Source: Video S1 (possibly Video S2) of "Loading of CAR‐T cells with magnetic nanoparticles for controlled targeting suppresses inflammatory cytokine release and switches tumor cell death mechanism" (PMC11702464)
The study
The authors load human CD3+ T cells with superparamagnetic iron oxide nanoparticles (SPIONs) so that a magnet can steer them, and test how loading affects T cells carrying a chimeric antigen receptor (CAR) against the melanoma surface antigen CSPG4.

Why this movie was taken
To follow T cells and A375M human melanoma cells together in culture. T cells were electroporated without mRNA (Mock, Video S1) or with CAR mRNA (Video S2), loaded with 80 µg Fe/mL SPIONs for 4 h, then added to 2×10^5 A375M cells at 20 T cells per tumour cell. Nanolive real-time microscopy, one image every 2 min, shown as a single grey-scale 3D rendering in a grid box. No fluorescent marker is stated for this movie. No readable clock or scale; grid spacing is not given. Many frames are repeats (about 472 distinct of 2992).

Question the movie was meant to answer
How do the T cells and the melanoma cells behave over time when cultured together, and does the shape or state of the melanoma cells change?

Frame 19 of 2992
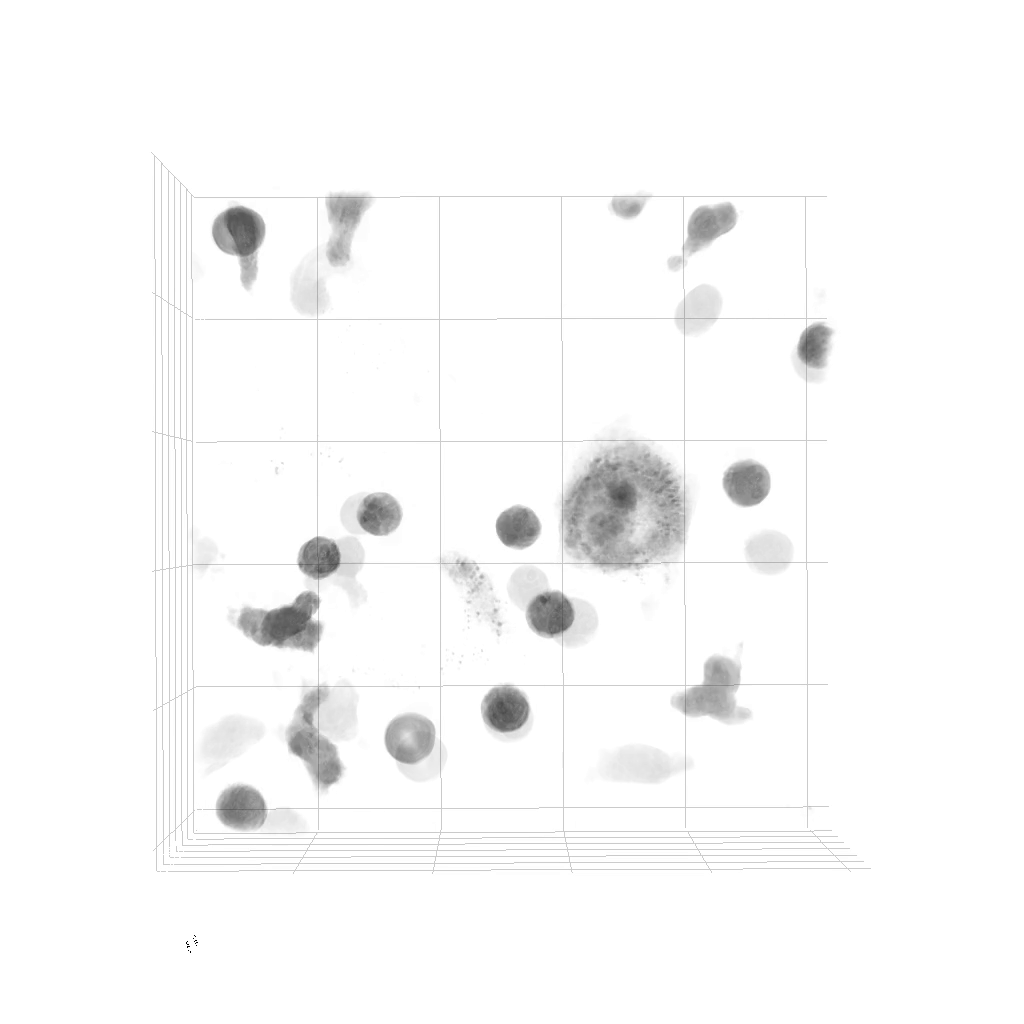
This co-culture brings together human T cells carrying iron oxide nanoparticles and A375M melanoma cells that may become their targets. The contrast probably comes from refractive index, so dense nuclei, granules and compact cells stand out without a label. A T cell normally crawls by actin flow and scans surfaces. If its receptor engages antigen, it stops, builds a synapse and delivers perforin and granzymes, which drive the target into apoptosis. A CAR against CSPG4 would supply that recognition; Mock T cells lack it, and this movie could show either. The test is whether loaded T cells still move, make contact and alter the melanoma cell.

The one large cell is most likely a melanoma cell, about three times wider than its neighbours, and it is rounding up. Within about 6 minutes, if repeats are evenly spread, it lost a tapering corner and thickened from a pale, granule-rimmed body into a nearly round cell with dense inner bodies, probably nucleoli or condensing nuclear material. Loosening adhesions and a contracting cortex would explain this, as before mitosis or on detachment. It shows no blebs. The small cells are probably T cells. Many are compact spheres, as in resting or weakly attached lymphocytes, while others are elongated or lobed, some with a tail resembling a uropod, suggesting motility. None clearly touches the large cell. The granular streak nearby may be a thin part of another adherent cell, or remnants.

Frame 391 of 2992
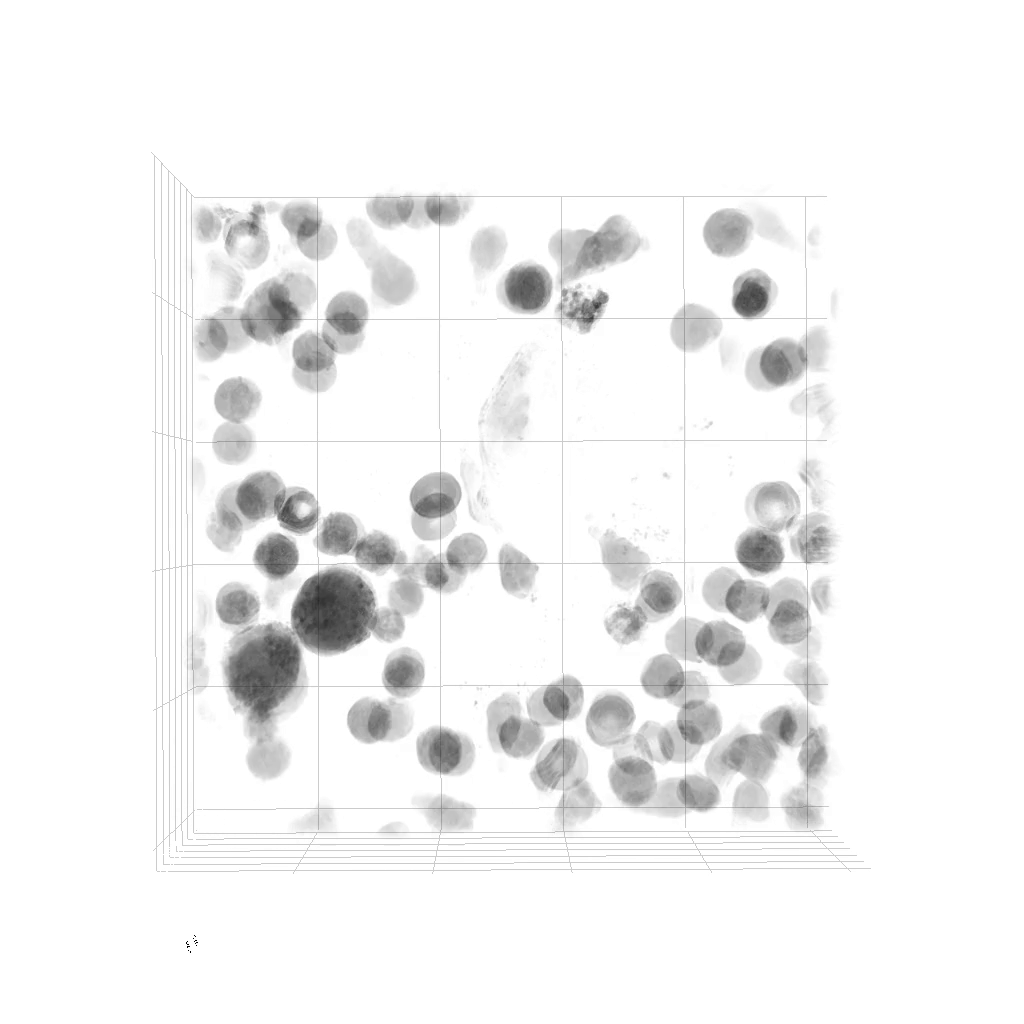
The melanoma cells are dividing despite T cells pressing around them. The first large cell finished rounding, became a smooth sphere crossed by a dense band, the chromosomes aligned at metaphase, by about half an hour, and then two compact daughters. Those probably flattened into the paler, granular cells seen later at about the same place, and then became too thin to show clearly. Flattening fits re-adhesion after division, though loss of a daughter is not excluded.

A second large cell repeated the sequence: a metaphase plate held for about half an hour, two separated chromosome masses at anaphase or telophase, and now two dense, rounded daughters. Their compactness therefore need not mean apoptosis.

Small, probably T, cells have become two to three times more numerous, likely by settling or drifting in, and most are spherical. Several abut the daughters, but contact alone does not show a synapse. A few shrunken, coarsely granular small bodies may be dying T cells or debris. No melanoma killing is evident, but that does not identify Mock versus CAR.

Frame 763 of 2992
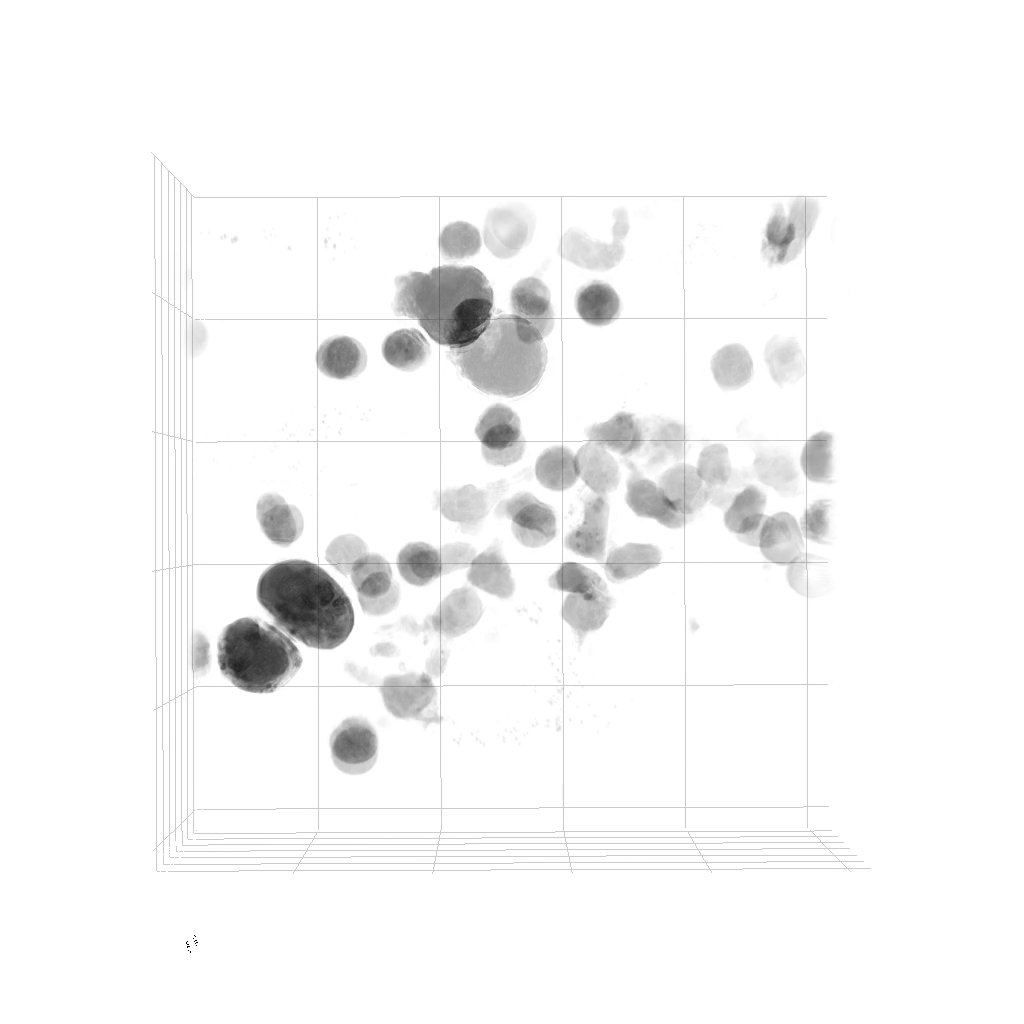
The two melanoma daughters probably die in this interval, after repeated contact with small, probably T, cells. They first re-spread into flat, granular cells within about 30 minutes, if repeats are evenly spread. A lobed cell then lay against one daughter and a small cell abutted the other, which contracted abruptly; its sister lifted and rounded about 10 minutes later. A small cell lodged between them, one began to bleb, and over roughly 40 minutes half a dozen or more small cells clustered on both as they shrank into coarsely granular, ragged bodies. Two compact, very dense cells now lie there without a metaphase plate, as expected when dying cells lose water and condense. In other work, melanoma cells often die only after several T cells deliver damage in succession (PMC8410835), which such a cluster would fit. The cause is still unproven: stress after division may have come first and the T cells gathered later. Mock T cells also cause background lysis of A375M at high ratios (PMC6721485), so this does not identify the CAR.

Elsewhere one large, dense cell with a clear pocket has been tumbling through the field with small cells attached, jumping several cell diameters between time points. It is probably detached. The two pale bodies now visible there are probably this one cell blended from two time points, so they do not show swelling or lysis.

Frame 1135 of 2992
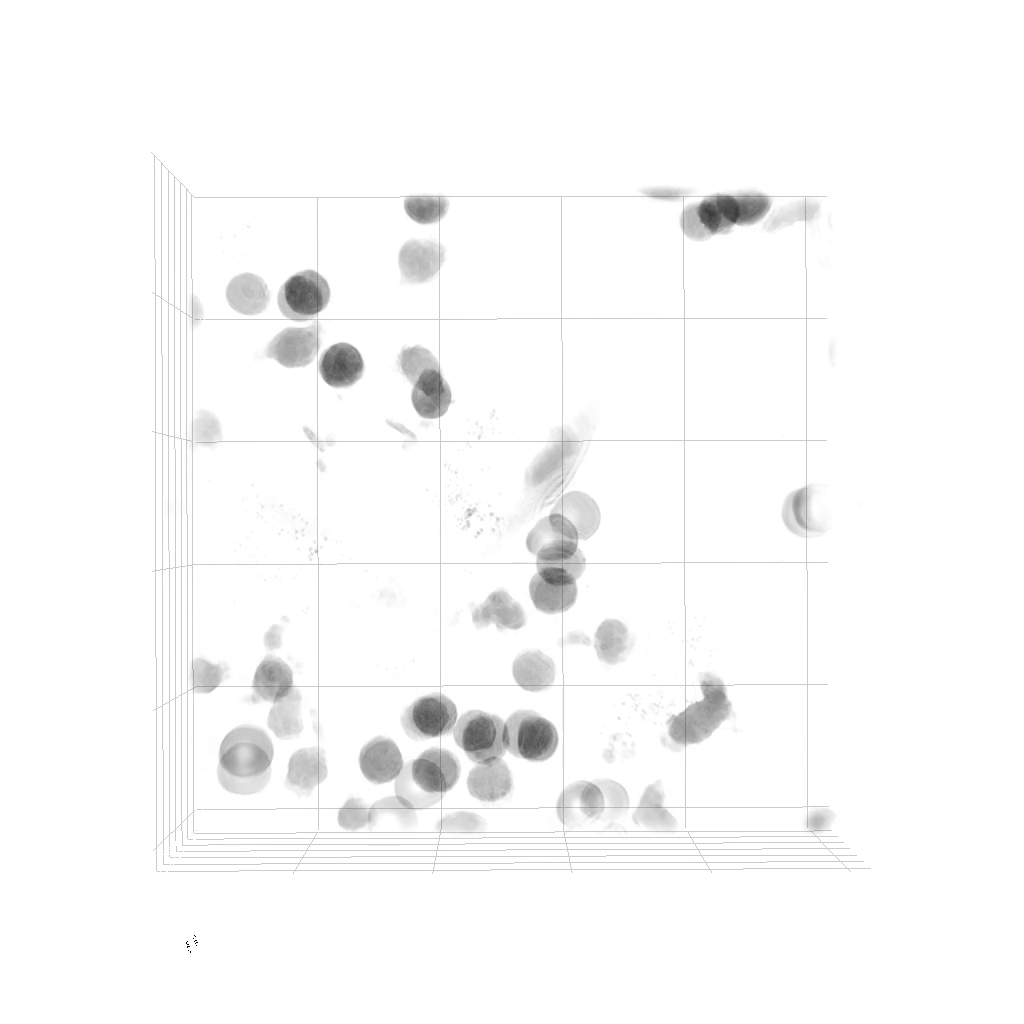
The two condensed melanoma cells do not recover. For nearly an hour and a half, if repeats are even, they stayed very dense; clumped lobes replaced their smooth edges, and one formed a smooth, pale dome holding smaller spheres. No metaphase plate or re-spreading followed. Loss of volume, clumping and blistering without recovery fit late apoptosis or secondary necrosis. Small cells touched them throughout, but after the injury. The pair then shifted abruptly to the edge of the field, drifted in and out of view, and now lies outside it, so it has lost firm attachment rather than flattened.

Living melanoma cells remain. A thin, spindle-shaped cell with a denser middle, probably over its nucleus, became visible beside a patch of fine granules and has persisted. Similar granule patches elsewhere stayed in place, as expected if organelles remain visible in cytoplasm too thin to render, which supports flat, attached cells over scattered debris.

The tumbling dense cell left the field early. Briefly visible vesiculated fragments suggest some further cell death, of unknown origin.

T cells exchange rapidly through the field. Several became pear-shaped with uropod-like tails, suggesting migration, while most remain round; drift may move those. These cells show no new contact followed by killing, and Mock versus CAR stays open.

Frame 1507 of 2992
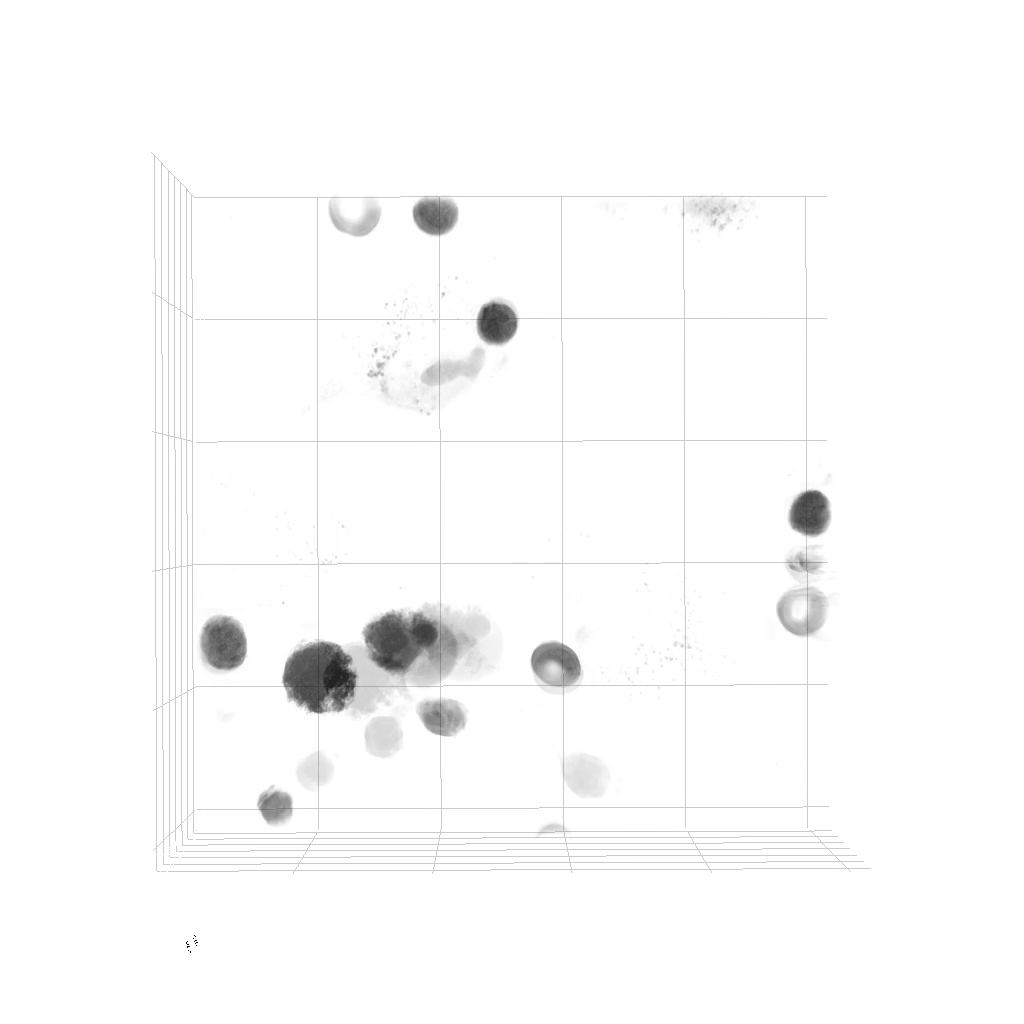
The two dying melanoma cells probably drifted back into view within a few minutes and show no recovery, while another melanoma cell keeps crawling. One of the returning pair carries the same smooth dome and enclosed sphere as the cell that left, which supports their identity; the other is uniformly dense and ragged. For nearly two hours, if repeats are even, neither formed a metaphase plate or re-spread. A lobed, probably T, cell stuck to the domed one for about 15 minutes, and its spread body made the fan-like outline there, but this contact came after injury. The pair has just been displaced together, and the pale, cloudy copies beside it are probably blended time points, not leaked contents.

Nearby, the granule patch moved steadily in one direction, by about one grid spacing in roughly 100 minutes, and now lies inside a crescent of thin cytoplasm. This supports a living, migrating melanoma cell, with what may be a stretched T cell across it.

Small cells have fallen to roughly half their earlier number. Many pale-centred discs stacked face to face in a drifting chain, as red blood cells do, so contaminating erythrocytes are likely. New contacts with living melanoma cells were brief, so no fresh killing is established.

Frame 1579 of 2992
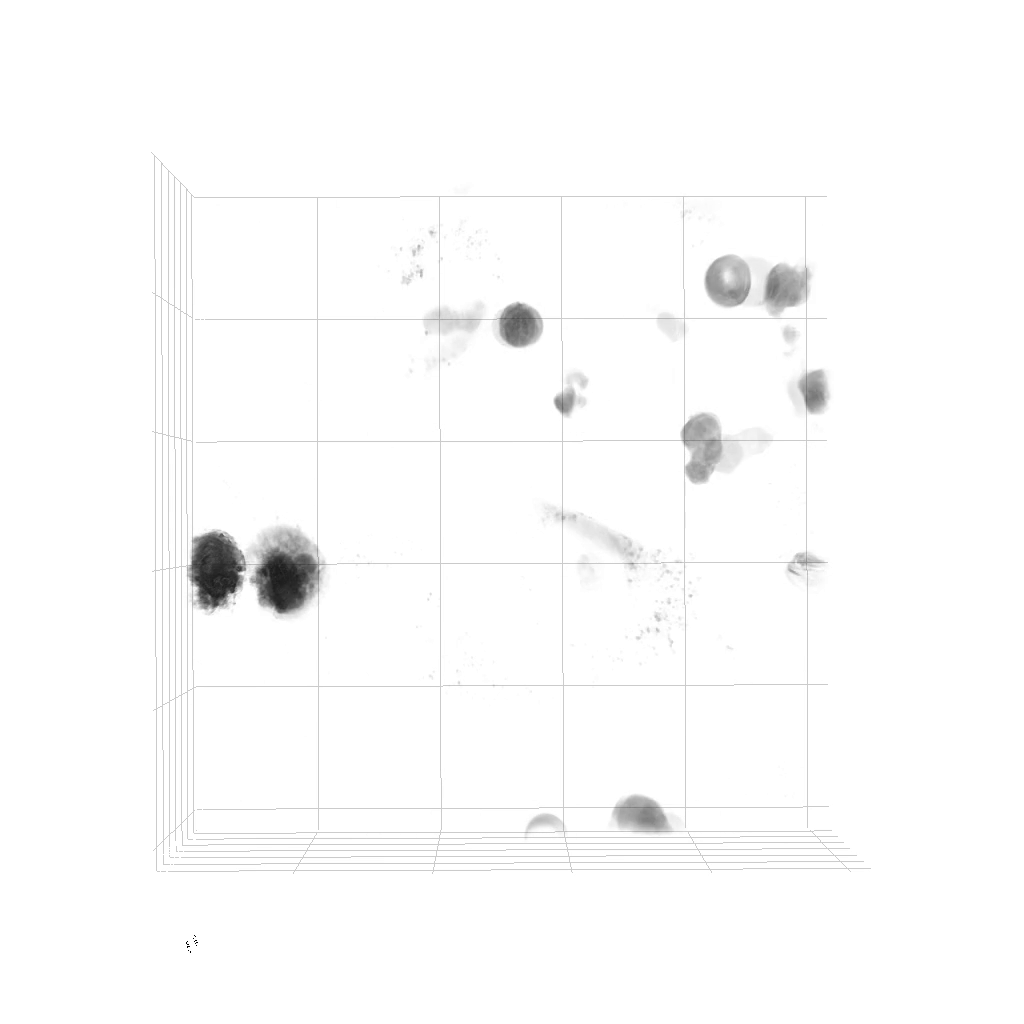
The two injured cells are probably in late apoptosis, with membrane blistering, and show no recovery. Over roughly 20 minutes, if repeats are even, they swung around each other and travelled together before settling side by side, confirming that they are not firmly attached. Both stay dense and ragged. One carried a smooth, pale dome enclosing a smaller sphere for most of the interval. This fits a fluid-filled blister where membrane has separated from the cortex, though an adhering T cell could supply the inner sphere. The surrounding pale material and small fragments come and go, so release of contents is unproven.

The flat melanoma cells remain active. The first cell's granules advanced further, while a second granule patch gained a long, thin, granule-lined extension, probably a protrusion or thickened edge. One round T cell stayed close to the first cell without visible injury to it. Other T cells passed through, some lobed or tailed. This prolonged proximity without damage neither shows killing nor separates Mock from CAR.

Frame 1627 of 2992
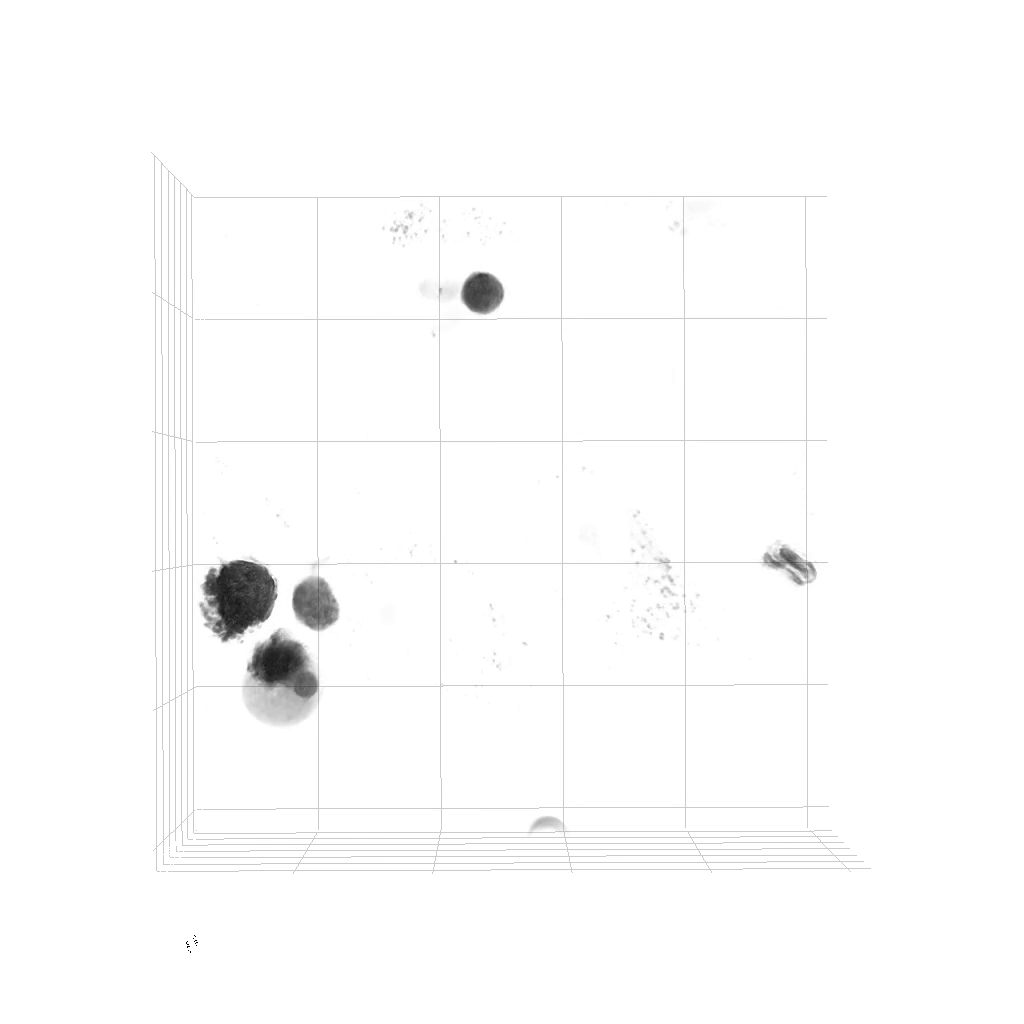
The second injured cell keeps a membrane separated from its shrunken contents, consistent with late apoptosis or secondary necrosis. Its pale dome came fully into view as a large, smooth bubble when the cell turned and moved below its partner. The bubble is about as wide as before, so rotation rather than growth probably explains the change. This strengthens the blister interpretation. The smaller sphere on it turns with the cell and is smaller than the nearby round T cells, so a bleb or apoptotic fragment now seems likelier than a T cell. The partner stays dense, with ragged blebs concentrated on one side. Small, probably T, cells touched both, but after injury, so these contacts do not identify its cause.

The first flat melanoma cell probably kept crawling: its granules advanced while the pale cytoplasm behind them shrank, as in rear retraction. A round T cell stayed close and moved broadly the same way, perhaps tethered, though another T cell overlapped it briefly. The second flat cell's extension sharpened, then shortened and vanished while its granules persisted, suggesting retraction or thinning rather than death. Neither shows clear injury; Mock versus CAR remains open.

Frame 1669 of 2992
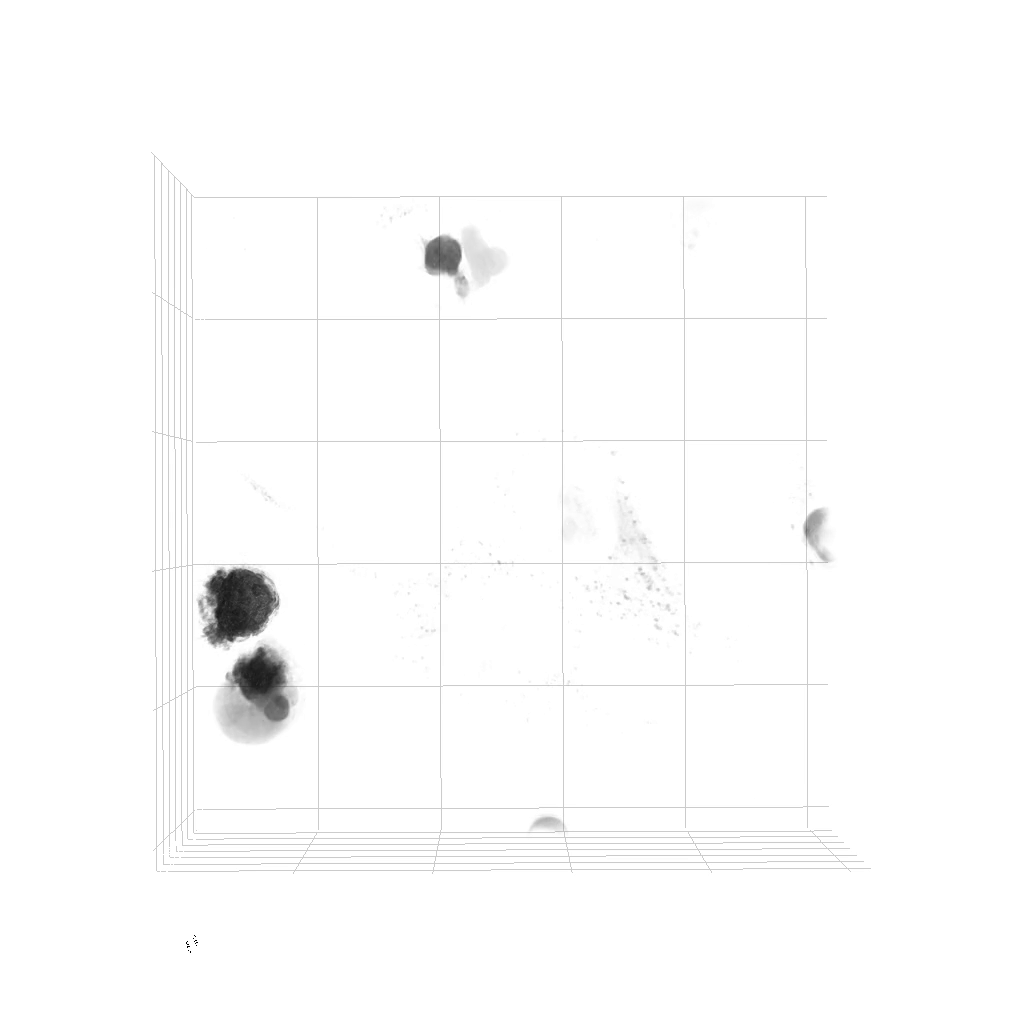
The second flat melanoma cell is probably extending again. Over about 13 minutes, if repeats are even, its granules gathered into a tapering wedge as pale cytoplasm appeared along and beside it. Regrowth after the earlier shortening favours a cycle of protrusion and retraction by a living cell, with organelles carried into the thicker cytoplasm, although the separate pale patch could be a neighbour. The first flat cell shows fewer granules at the edge of the view, so it has probably crawled mostly out of sight.

The T cell that lingered there was a dense sphere at first; then paler, tailed and triangular bodies appeared, and now a compact cell lies beside a thin, lobed sheet. This could be a T cell polarizing and spreading, or several T cells passing one another; the sheet may also be melanoma cytoplasm.

The injured pair shows no recovery. The bubble changed little and has not burst, and the nearby T cell left, so there is no sustained attack here.

